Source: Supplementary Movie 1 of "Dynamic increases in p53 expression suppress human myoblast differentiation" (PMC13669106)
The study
The authors follow the level of p53, tagged with the yellow fluorescent protein Venus, in single immortalized human skeletal myoblasts (clonal line M007 p53-Venus) after a differentiation signal, and ask how it relates to what each cell becomes.

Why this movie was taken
It is the example brightfield record of cells in differentiation medium (DMEM with 2% horse serum) without added drug. It shows cell morphology only; p53-Venus is not visible here (the Venus channel is a separate movie). Single panel, 20x objective, 37 °C, 5% CO2. Time zero is the medium switch. Frames are stated to be 5 min apart; the printed clock runs from 0h 0m to 49h 50m. About half the frames may be duplicates. Scale bar 100 µm.

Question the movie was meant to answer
After the switch to differentiation medium, do the cells change in shape, arrangement or number, does any fusion occur, and if so when and in which cells?

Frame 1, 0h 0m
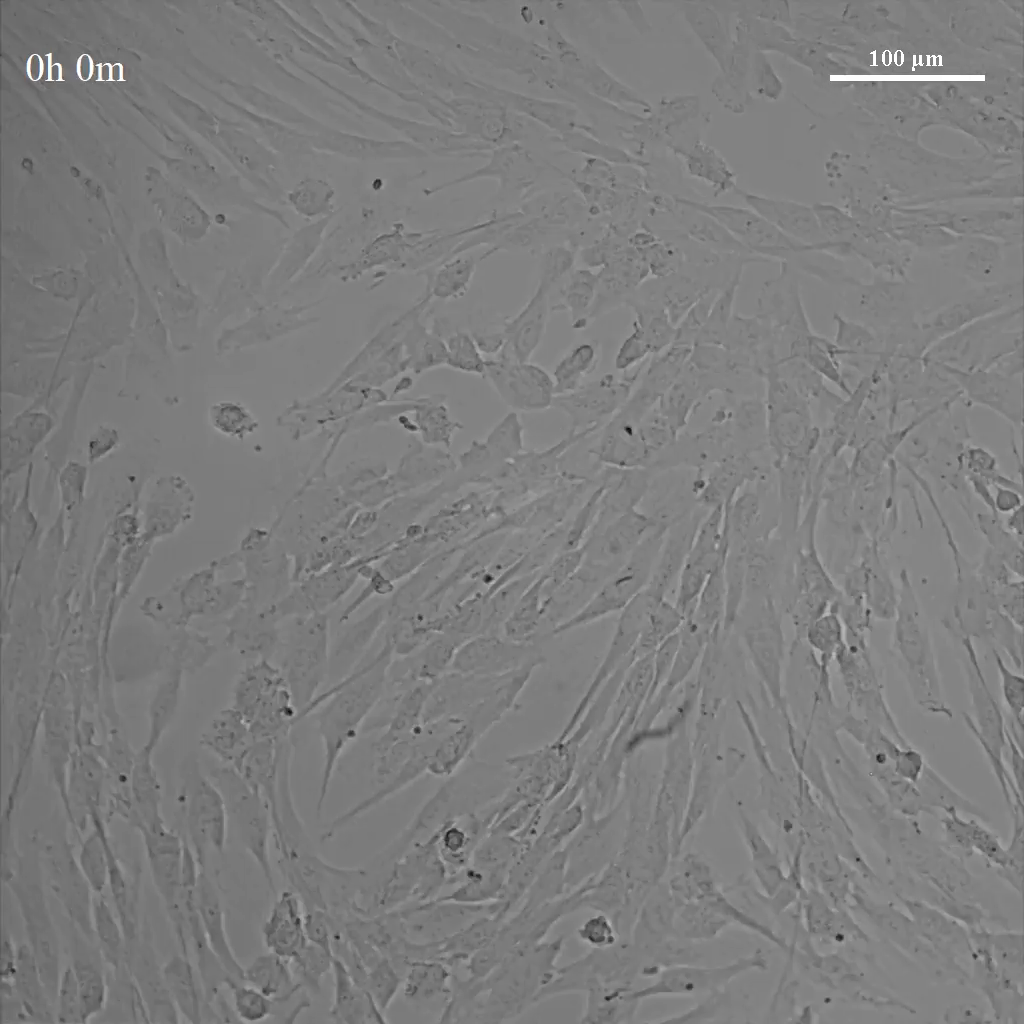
These are immortalized human skeletal myoblasts, the mononucleated precursors that build muscle fibres. In rich serum, growth factors keep such cells cycling. From other work, cutting serum lets MyoD-family factors and p21 drive cell-cycle exit and turn on myogenin. Committed cells then elongate, align, adhere through cadherins and merge their membranes using myomaker and myomerger to form multinucleated myotubes. Other cells die or stay behind as undifferentiated reserve cells. p53 can promote arrest or death, and the study asks how its level relates to each cell's fate. Here only shape, movement, number and fusion can be followed, because p53-Venus is not visible.

At the medium switch the myoblasts form a nearly confluent, flat sheet. Most are spindle-shaped and already lie side by side in local streams that fan out in different directions, with cell-free gaps between them. This order probably comes from crowding and contact guidance during growth, so alignment alone will not count as differentiation. Broader, granular cells and scattered compact, dark, rounded ones are mixed in; the latter could be dividing, loosely attached or dying, and one frame cannot decide. No clear myotube is evident, although overlapping borders and faint nuclei would make a small one hard to exclude.

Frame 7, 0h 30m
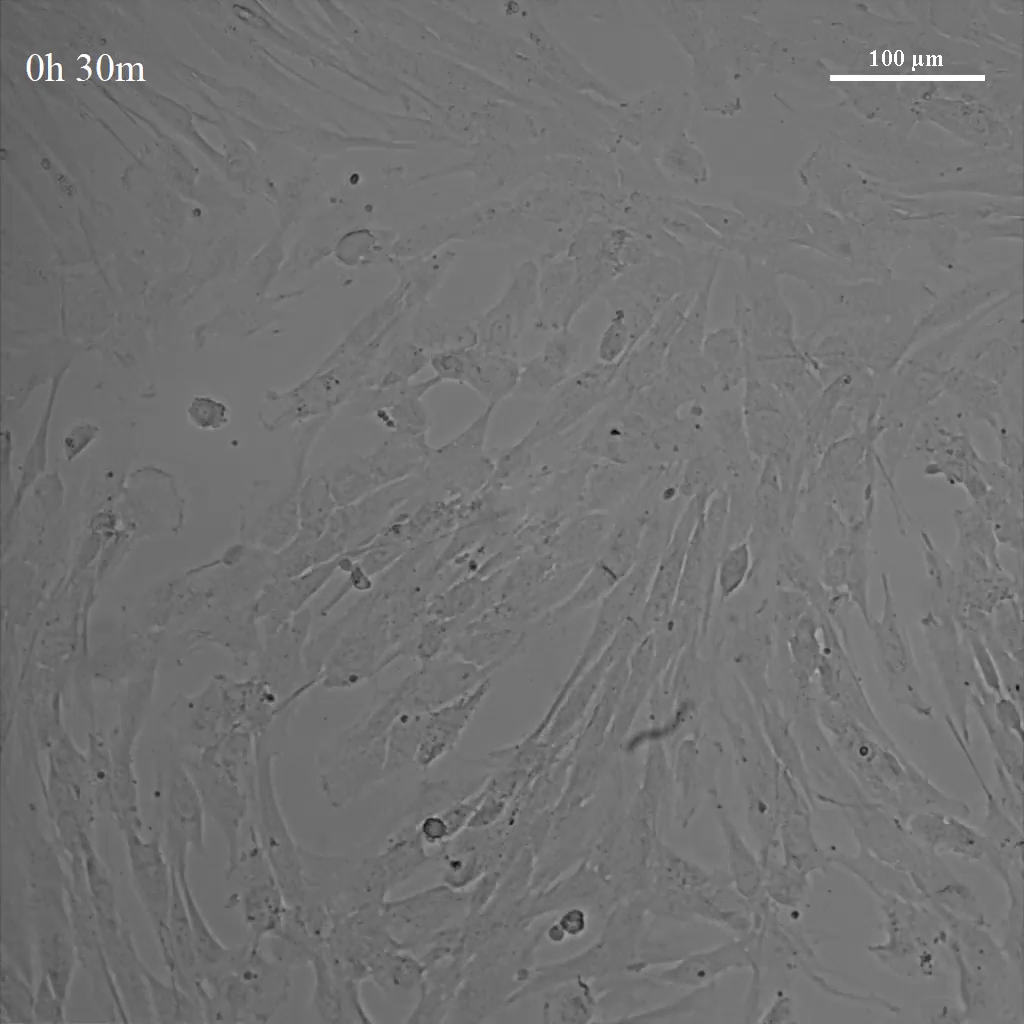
Some myoblasts are still dividing, which settles the identity of part of the compact, rounded class. One in the right-hand stream is already round at the switch, shows a dark central band consistent with a metaphase plate at about 10 min, elongates at 15 min and is two cells by 20 min. The daughters have largely flattened by 30 min. A second cell near the right edge rounds up and splits at about the same time, and its daughters become spindle-shaped. They were probably past the G1 restriction point before serum fell, so they finish mitosis regardless; exit should come in the next G1.

Other rounded cells behave differently: one near the bottom stays dark and lobed without dividing, and a small round body lies beside it by 30 min, perhaps blebbing and death. Streams keep their layout, and no fusion is seen. The shared displacement of the sheet is stage drift, and the fading outlines probably reflect focus, so neither shows migration or general flattening.

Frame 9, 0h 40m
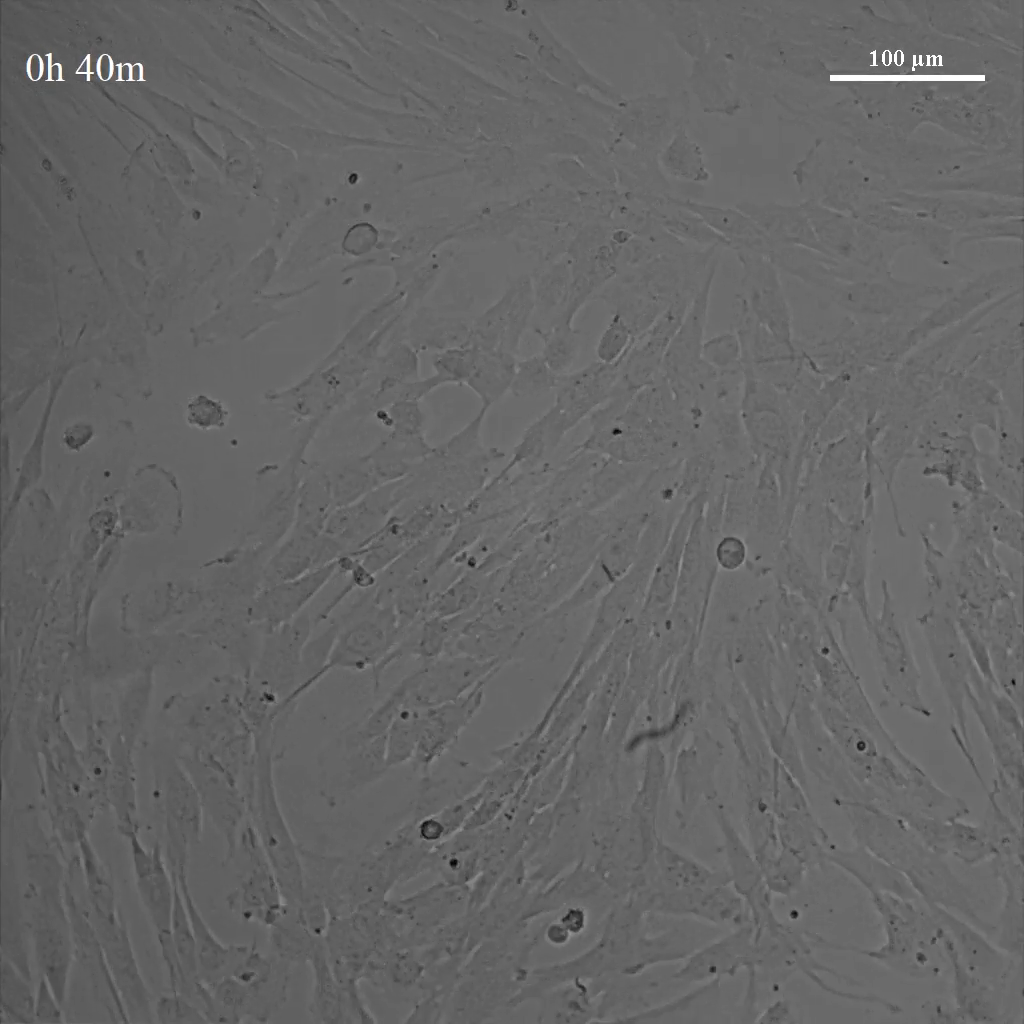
Another myoblast appears to be entering mitosis, so cells are still cycling 40 min after the serum cut. Beside the central fan of aligned cells, one that was lemon-shaped with pointed ends at 30 min draws in its tips by 35 min and is a smooth sphere about 18 µm across at 40 min. In other dividing cells, CDK1 activity loosens focal adhesions while RhoA-driven actomyosin tension and osmotic pressure round the cell, making room for the spindle. The smooth, unblebbed outline favours this over death, but division has not yet been seen. A cell in the upper-left gap also becomes rounder and more sharply outlined; mitosis or partial detachment could explain that.

The ragged, knobbly cell in the left gap keeps its irregular edge and the lobed pair near the bottom stays undivided, consistent with blebbing or dying cells but not proof. Neighbouring spindle cells hold their alignment, with no visible fusion.

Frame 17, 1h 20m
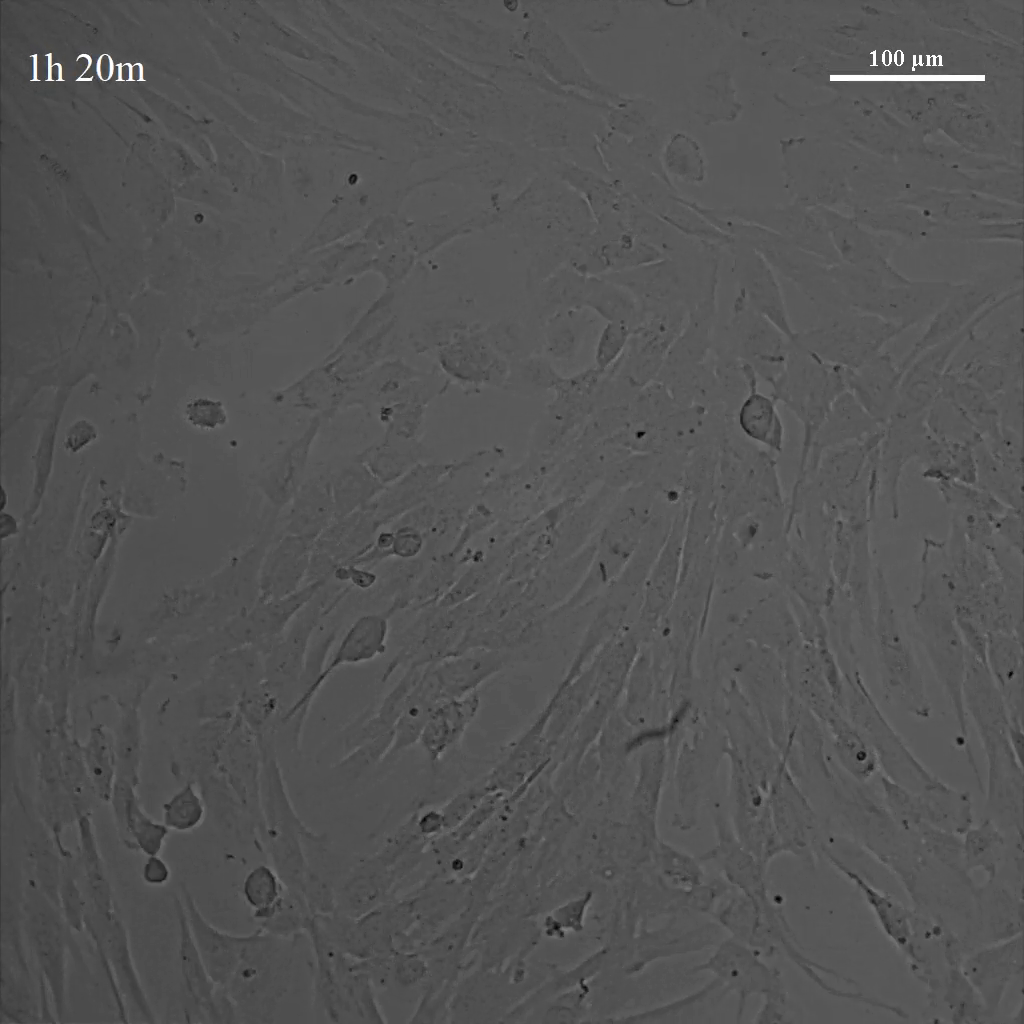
The myoblasts are still completing divisions, and several more are rounding up 80 minutes after the serum cut. The rounded cell in the upper-left gap is pinched at 45 min and is two bodies at 50 min, so its rounding was mitosis, not detachment. The sphere beside the central fan lengthens at 55 min and is two bodies by 1h 0m. These have mostly flattened by 1h 20m, so that suspected mitosis was real too. At the lower left, a spindle cell draws in to a tailed teardrop by 50 min, is round at 1h 5m and is a compact pair by 1h 15m, probably its daughters, while the neighbour touching them and another nearby cell swell and round.

Above the gap, a flat cell pulls its body together but keeps a long tail, probably an adhesion-anchored retraction fibre. Another right of centre does the same. These cells probably passed the restriction point before the switch, although contraction or partial detachment remains possible until they divide.

The lobed pair near the bottom is two similar spheres at 1h 0m; by 1h 20m one is an angular, spreading cell and the other a clump of dark knobs. A blebbing division in which one product dies would fit, so both were not dying. The ragged cell in the left gap is unchanged. Touching rounded cells keep separate outlines, so I see no fusion.

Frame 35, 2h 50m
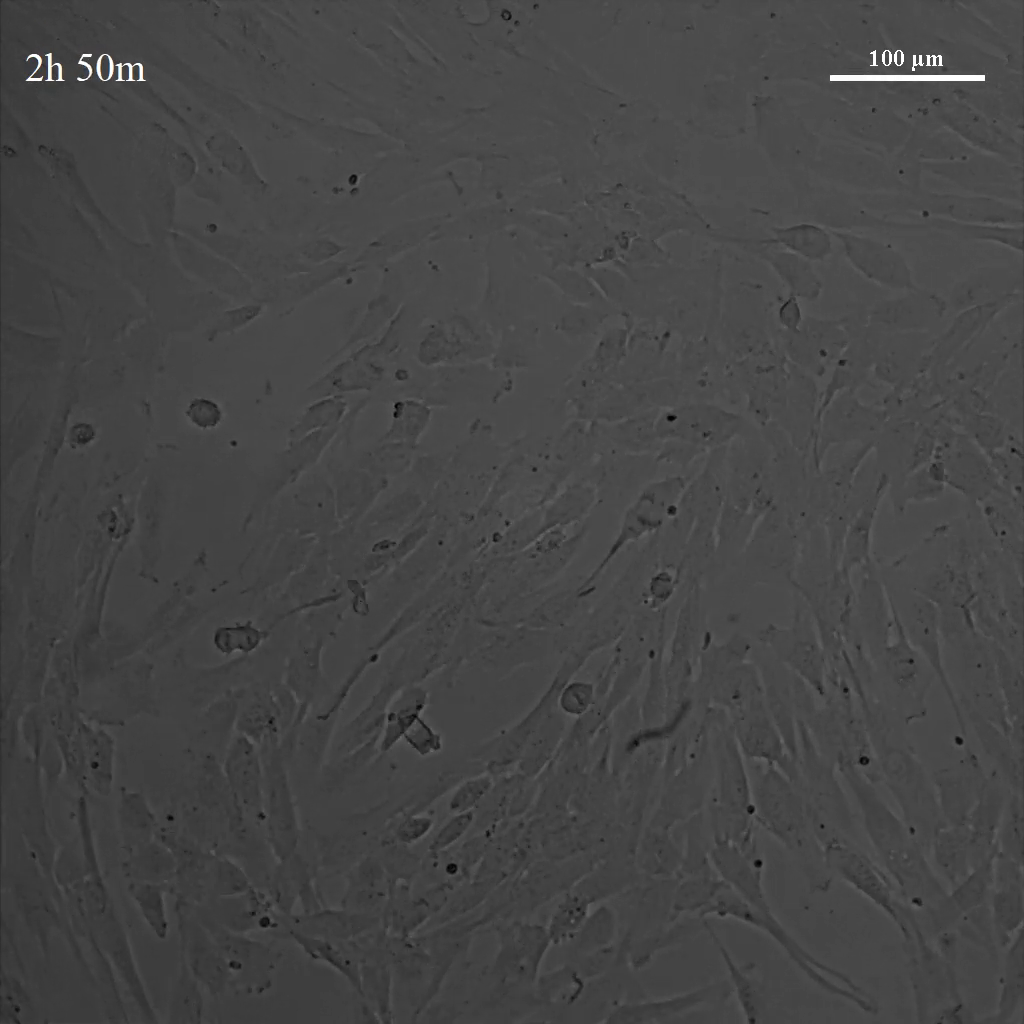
The myoblasts are still passing through mitosis nearly three hours after the serum cut, so the population has not yet left the cycle. The tailed cell above the gap is two bodies by 1h 40m, and the one right of centre constricts at 1h 35m, so both were entering mitosis. Near the bottom, a rounded cell is pinched in two by 1h 35m and its daughters flatten by 1h 50m. Its neighbour is constricted at 2h 10m and gives two spreading cells by 2h 20m. In the upper right one cell splits by 2h 5m and the one below it by 2h 30m. A sphere left of the central stream, still tethered by a thin process at 2h 35m, is constricted at its middle at 2h 50m, as expected when the actomyosin ring closes.

The flat, ragged cell in the central gap draws in to a smooth sphere by 2h 35m, then becomes angular and apparently double, probably dividing. Its spikes were thus likely retraction fibres, so ragged edges alone were weak evidence of death. The similar cell in the left gap is now smoother but undivided: arrested, loosely attached or dying.

Daughters rejoin existing streams as separate spindles; no fusion is visible.

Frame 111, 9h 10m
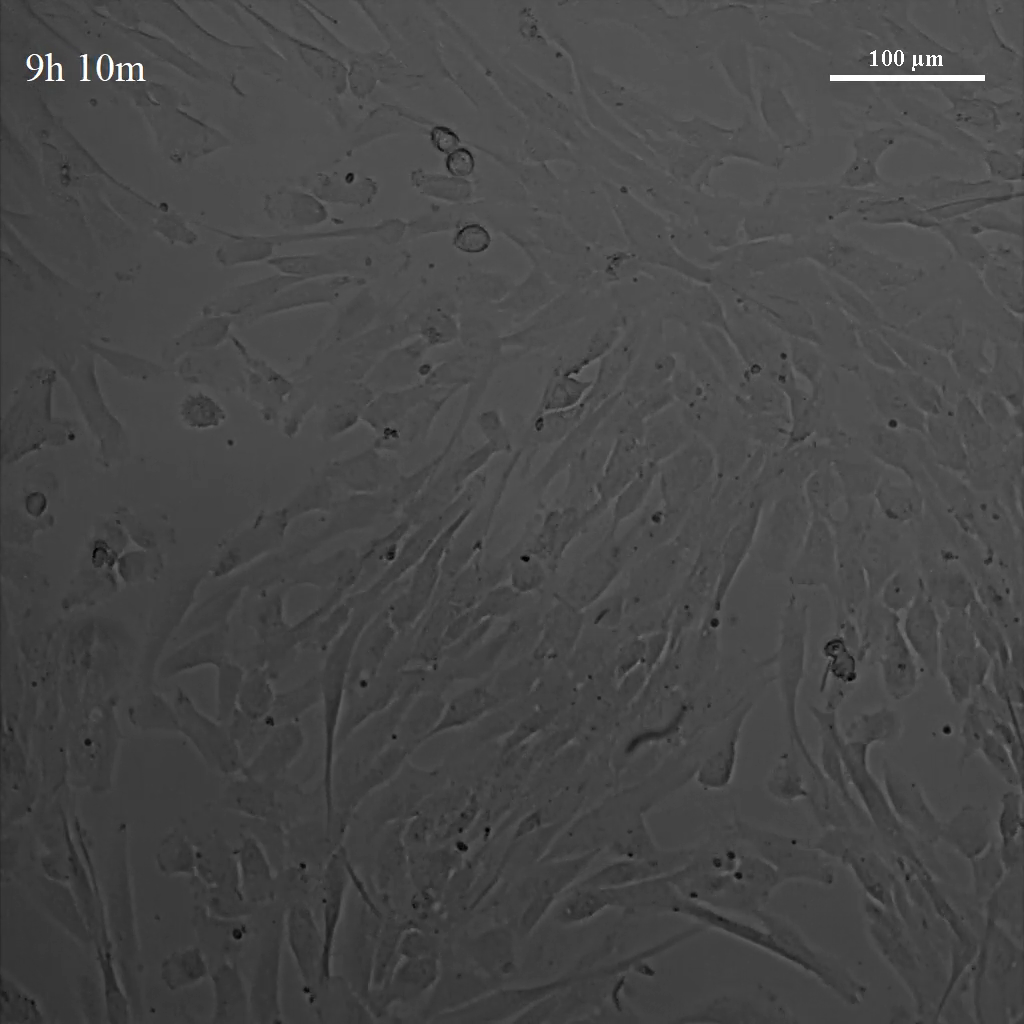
The myoblasts are still dividing more than nine hours after the serum cut, while the sheet rearranges around them. The constricted cell and the angular, double one have both flattened, as expected after cytokinesis. New spheres and touching pairs then appear in scattered places, and at 9h 10m a fresh pair and a smooth sphere sit among the upper cells. Human cells need roughly this long for S phase and G2, so many may still be finishing cycles they had committed to before the switch.

The central stream now looks packed with narrow, parallel spindles, though sharper focus adds to this. To its left, cells retract and re-extend around gaps, and one becomes a long, thin bipolar spindle. Migration and guidance by neighbours could produce that without differentiation.

The ragged body in the left gap smooths into a sphere for about six hours, then grows broad and spiky again, without moving or dividing. That is too long for a normal mitosis; a loosely attached or arrested live cell and a dead one remain possible. On the right, a cell that is a smooth sphere at 8h 50m is dark and lobed at 9h 10m, which could be irregular cleavage or death. I see no fusion.

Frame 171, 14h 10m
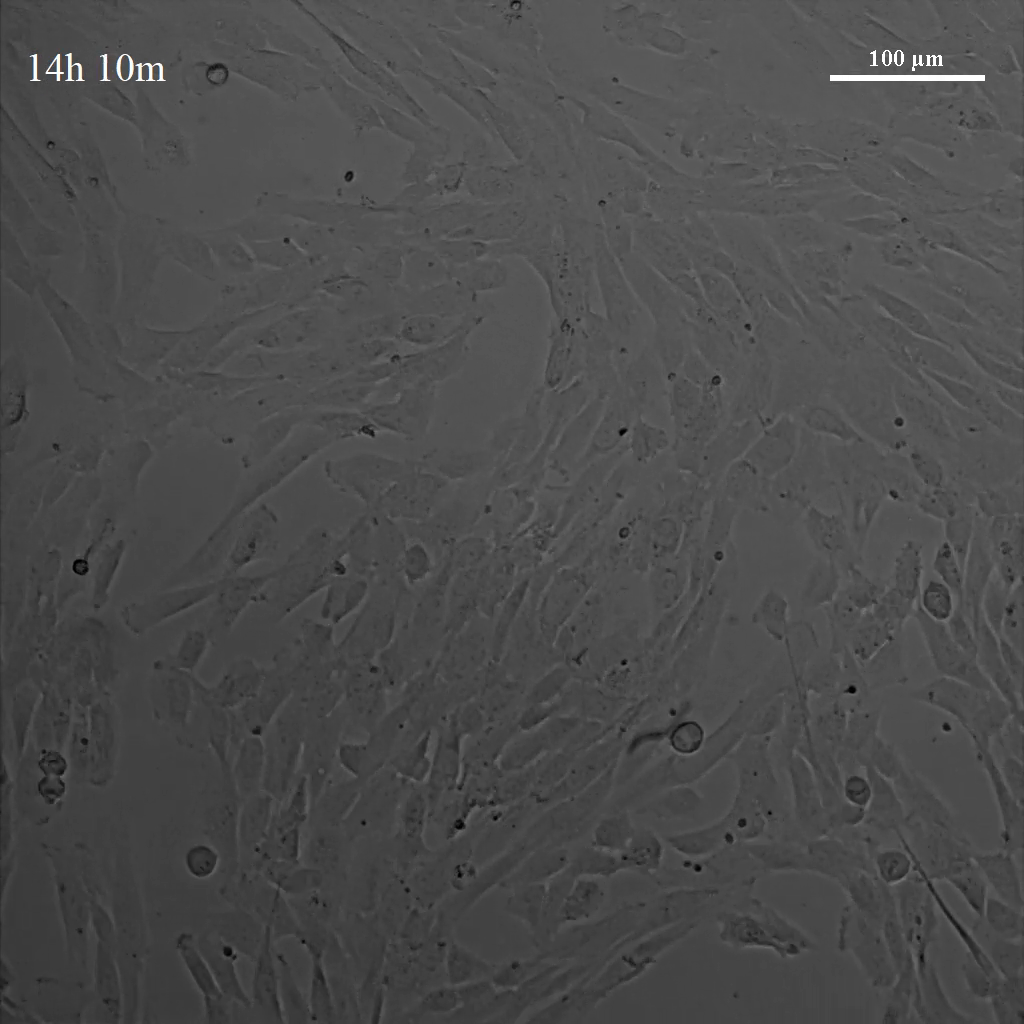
The myoblasts keep cycling 14 hours after the serum cut, with spheres and touching pairs throughout the interval, most often around 11 to 13 h, and several fresh ones at 14h 10m. Cells committed just before the switch could still be reaching mitosis, but the persistence suggests some passed the restriction point on the mitogens left in 2% serum.

Elongation does not mark exit here. The long, thin bipolar spindle collapses within five minutes, at 11h 40m, into a rounded body with a tail, beside the fresh daughters of another cell; it is itself a touching pair by 12h 10m. At the bottom, a thick spindle shortens over about two hours, is rounded from 12h 25m to 13h 20m, then spreads into a ragged form; its division was not resolved.

Left of centre, cells draw apart and a gap opens with a smooth, curved rim, probably through migration and cortical tension. The stationary ragged body in the left gap loses its spikes after 10h 0m and flattens onto the substrate by 11h 0m, so it was a live, loosely attached cell. The lobed cluster on the right is pinched at 9h 20m and flat by 9h 30m, so it was probably a blebbing division. I see no clear fusion.

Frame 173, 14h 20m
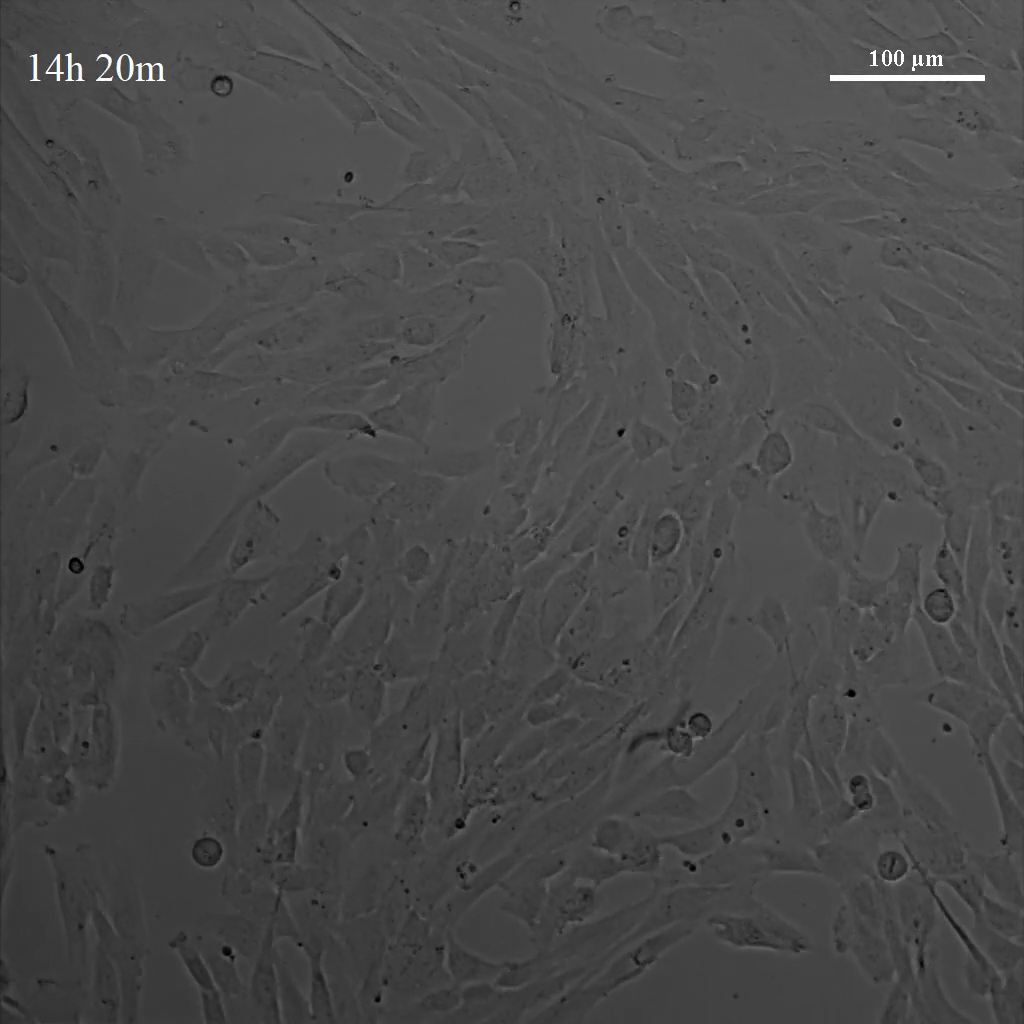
The myoblasts are in several stages of mitosis at once, so 14 hours of low serum has not stopped the cycle here. Right of the lower centre, the sphere beside the dark, curved debris lengthens and pinches by 14h 15m and is two smaller bodies at 14h 20m, as expected when anaphase separates the chromosomes and RhoA-driven actomyosin closes the furrow. At the left edge, the touching pair is rounded and distinct at 14h 15m, then flattens within five minutes, probably because falling CDK1 activity lets daughters rebuild adhesions.

Farther right, one rounded cell becomes a compact pair, probably dividing, while a nearby sphere shows a dark central band consistent with a metaphase plate. Two cells right of centre become compact and sharply outlined, probably entering mitosis. The lower-left sphere stays undivided, perhaps still in early mitosis.

Neighbouring spindles barely change over these ten minutes, and I see no fusion. Contact between rounded cells here reflects separation after division, not merging.

